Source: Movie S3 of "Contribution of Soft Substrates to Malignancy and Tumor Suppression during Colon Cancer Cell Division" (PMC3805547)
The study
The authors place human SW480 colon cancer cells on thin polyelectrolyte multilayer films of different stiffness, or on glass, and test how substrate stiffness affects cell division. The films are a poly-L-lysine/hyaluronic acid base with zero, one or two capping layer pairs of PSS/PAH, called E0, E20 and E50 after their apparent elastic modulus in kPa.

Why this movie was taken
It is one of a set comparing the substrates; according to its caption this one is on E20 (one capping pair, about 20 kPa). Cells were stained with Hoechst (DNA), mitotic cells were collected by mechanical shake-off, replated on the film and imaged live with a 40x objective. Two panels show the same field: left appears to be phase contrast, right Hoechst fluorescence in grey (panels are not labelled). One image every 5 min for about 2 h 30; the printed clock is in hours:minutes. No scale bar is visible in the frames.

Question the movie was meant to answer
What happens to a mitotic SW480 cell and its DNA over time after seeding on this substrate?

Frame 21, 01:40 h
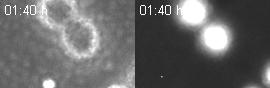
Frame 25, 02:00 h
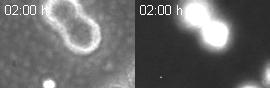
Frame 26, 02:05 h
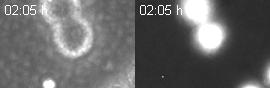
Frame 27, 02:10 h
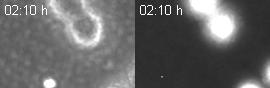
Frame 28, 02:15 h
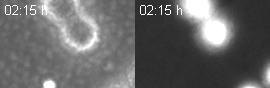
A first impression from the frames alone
Late opening of a deeply furrowed division site, more than an hour after cleavage. Seen: one rounded cell splits its DNA (00:00-00:05) and furrows by 00:10. It shows two rounded bodies meeting at a narrow contact for over an hour. Between 01:40 and 01:50 the notches become a broad waist, one outline surrounds both lobes, no rim crosses between them, and two DNA masses remain. Established: furrow regression can follow failure to stabilise the midbody bridge and gives a binucleate cell. Inference: segregation succeeded and an unfinished bridge reopened, which would be a route to tetraploidy in an already aneuploid line. The delay points to late bridge or abscission failure, not a missing ring. Tight adhesion, or fusion after abscission, could look the same because no membrane is labelled.

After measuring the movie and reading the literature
Two daughter cells draw together after dividing
In one colon cancer cell filmed on a soft film, the two halves drew together more than an hour after pinching apart and lost most of the visible wall between them, and the movie cannot show whether they became one cell again or only stuck tightly together.

The tests that would settle this (membrane continuity, cytoplasmic exchange, midbody state) cannot be run on these movies. What follows concerns one cell pair.

A rounded SW480 cell on a 20 kPa film splits its DNA and furrows by 00:10. For about an hour its daughters sit as two round bodies with a bright boundary. The boundary then fades and the pair becomes a broad-waisted dumbbell with two DNA masses.

The change is real in the pixels. The phase signal crossing the junction, relative to the outer rim, falls from 0.70±0.06 (frames 7-15) to 0.15±0.05 (frames 22-30), while the waist widens to 20-24 px against lobes of 27-33 px. The fall begins near 01:15 and is gradual, not a sudden opening at 01:40. Outer rim sharpness is unchanged, so blur alone is not the cause, but background texture drifts at the same time.

It is not general. On E20 it occurs in 1 of 2 divisions: the other pair (S6) keeps its boundary, as does one E50 pair (S5), and the glass pair (S4) stays as two bodies. The other E50 pair (S2) shows a similar late loss, with a messier history. Nothing here links it to stiffness.

The meaning is undecided. Furrow regression predicts loss of the wall to the level of an open furrow, and that is nearly met. A faint ridge is left at the waist (8.9±2.6 grey levels), but an open furrow in S6 shows an equal bump, so the ridge does not reveal a wall. Regression also predicts continued widening into one round body. That is not seen: over 40 min the waist does not grow (slope -0.36 px per frame, p 0.075) and DNA spacing increases again. Tightening adhesion between daughters fits the plateau, since phase contrast brightens a cell-medium edge, not a tight contact (established knowledge). Against it, touching sisters in S5 and S6 keep a bright boundary. I put adhesion at about 45% and regression at 38%.

The source paper does not mention it. Its Figure 3A row for this cell stops at 01:00, before the change, and none of the other figures viewed scores binucleation. Whether any pairs counted as completing mitosis later rejoin is untested.

The nearest paper I opened, PMC4571092, already shows by time-lapse that fibroblast daughters on soft gel fuse after midbodies become unstable. If regression is right, what is left as new is one possible example in SW480 on these films.

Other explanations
1. Late furrow or bridge regression giving a binucleate cell, about 38%. For: near-complete loss of the cross-rim to open-furrow level, smooth common outline, published precedent on soft gels after shake-off (PMC4571092). Against: 40 min plateau without rounding, DNA spacing increases again, no bridge or midbody visible.
2. Optical effect of focus or cell height (tilted or overlying lobes), about 11%. For: Hoechst is out of focus, background texture drifts with the change, the pair moves in late frames. Against: outer rim sharpness is unchanged and the waist itself broadens.
3. True fusion after abscission, about 3%. Nothing supports it over regression; abscission state unknown.
4. Early injury or Hoechst-light effect on the cortex as sole cause, about 3%. 88% of mitotic cells on E20 lyse, but this pair is not seen to lyse.

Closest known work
Nearest: PMC4571092 (passages opened). Same: mitotic shake-off, replating on soft against stiff substrates, 5 min time-lapse, furrow and midbody form, then midbodies become unstable and presumptive daughters fuse on soft gel; about 23% fail. Differs: dermal fibroblasts, fibronectin-acrylamide at 1.6 kPa, many cells scored, midbodies identified. Left as new, if regression is right: only one possible example in SW480 on these films.
PMC6702736 (passages opened). Same: halted abscission in detached cells, furrow regression giving binucleate cells. Differs: fibroblast lines; detached BJ and BJ-LT pairs stay bilobular because septin prevents regression; Ras-transformed cells divide. A stable bilobed shape is thus a known state as well.
PMC11090133 (passages opened). Same: late furrow regression in human cells. Differs: hepatocyte organoids, programmed, membrane and tubulin markers.
PMC3741384 (not opened, abstract): multilobular cells with unfinished cytokinesis in suspension.
PMC6107547 (keyword passages only; abstract): SW480 survivors on soft substrate; nothing on binucleation found.

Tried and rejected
- The residual ridge as evidence for a wall: withdrawn, because an open furrow (S6 frame 2) shows an equally large bump and frame 29 shows none.
- Two-disc model with optional partition: partition amplitude ran to meaningless values, not used for the membrane question.
- Automatic tracking of the S2 pair jumped after frame 16 and was discarded; repeated from hand starting centres, frames 17-18 still poor.
- S6 frame 13 hand-centred profile misaligned, not used.
- Hoechst between the lobes not used because of saturation.
- Blur alone rejected as the full explanation: rim sharpness did not fall; background texture did correlate, so focus remains a rival.
- No search hit reported SW480 cytokinesis failure on soft films.

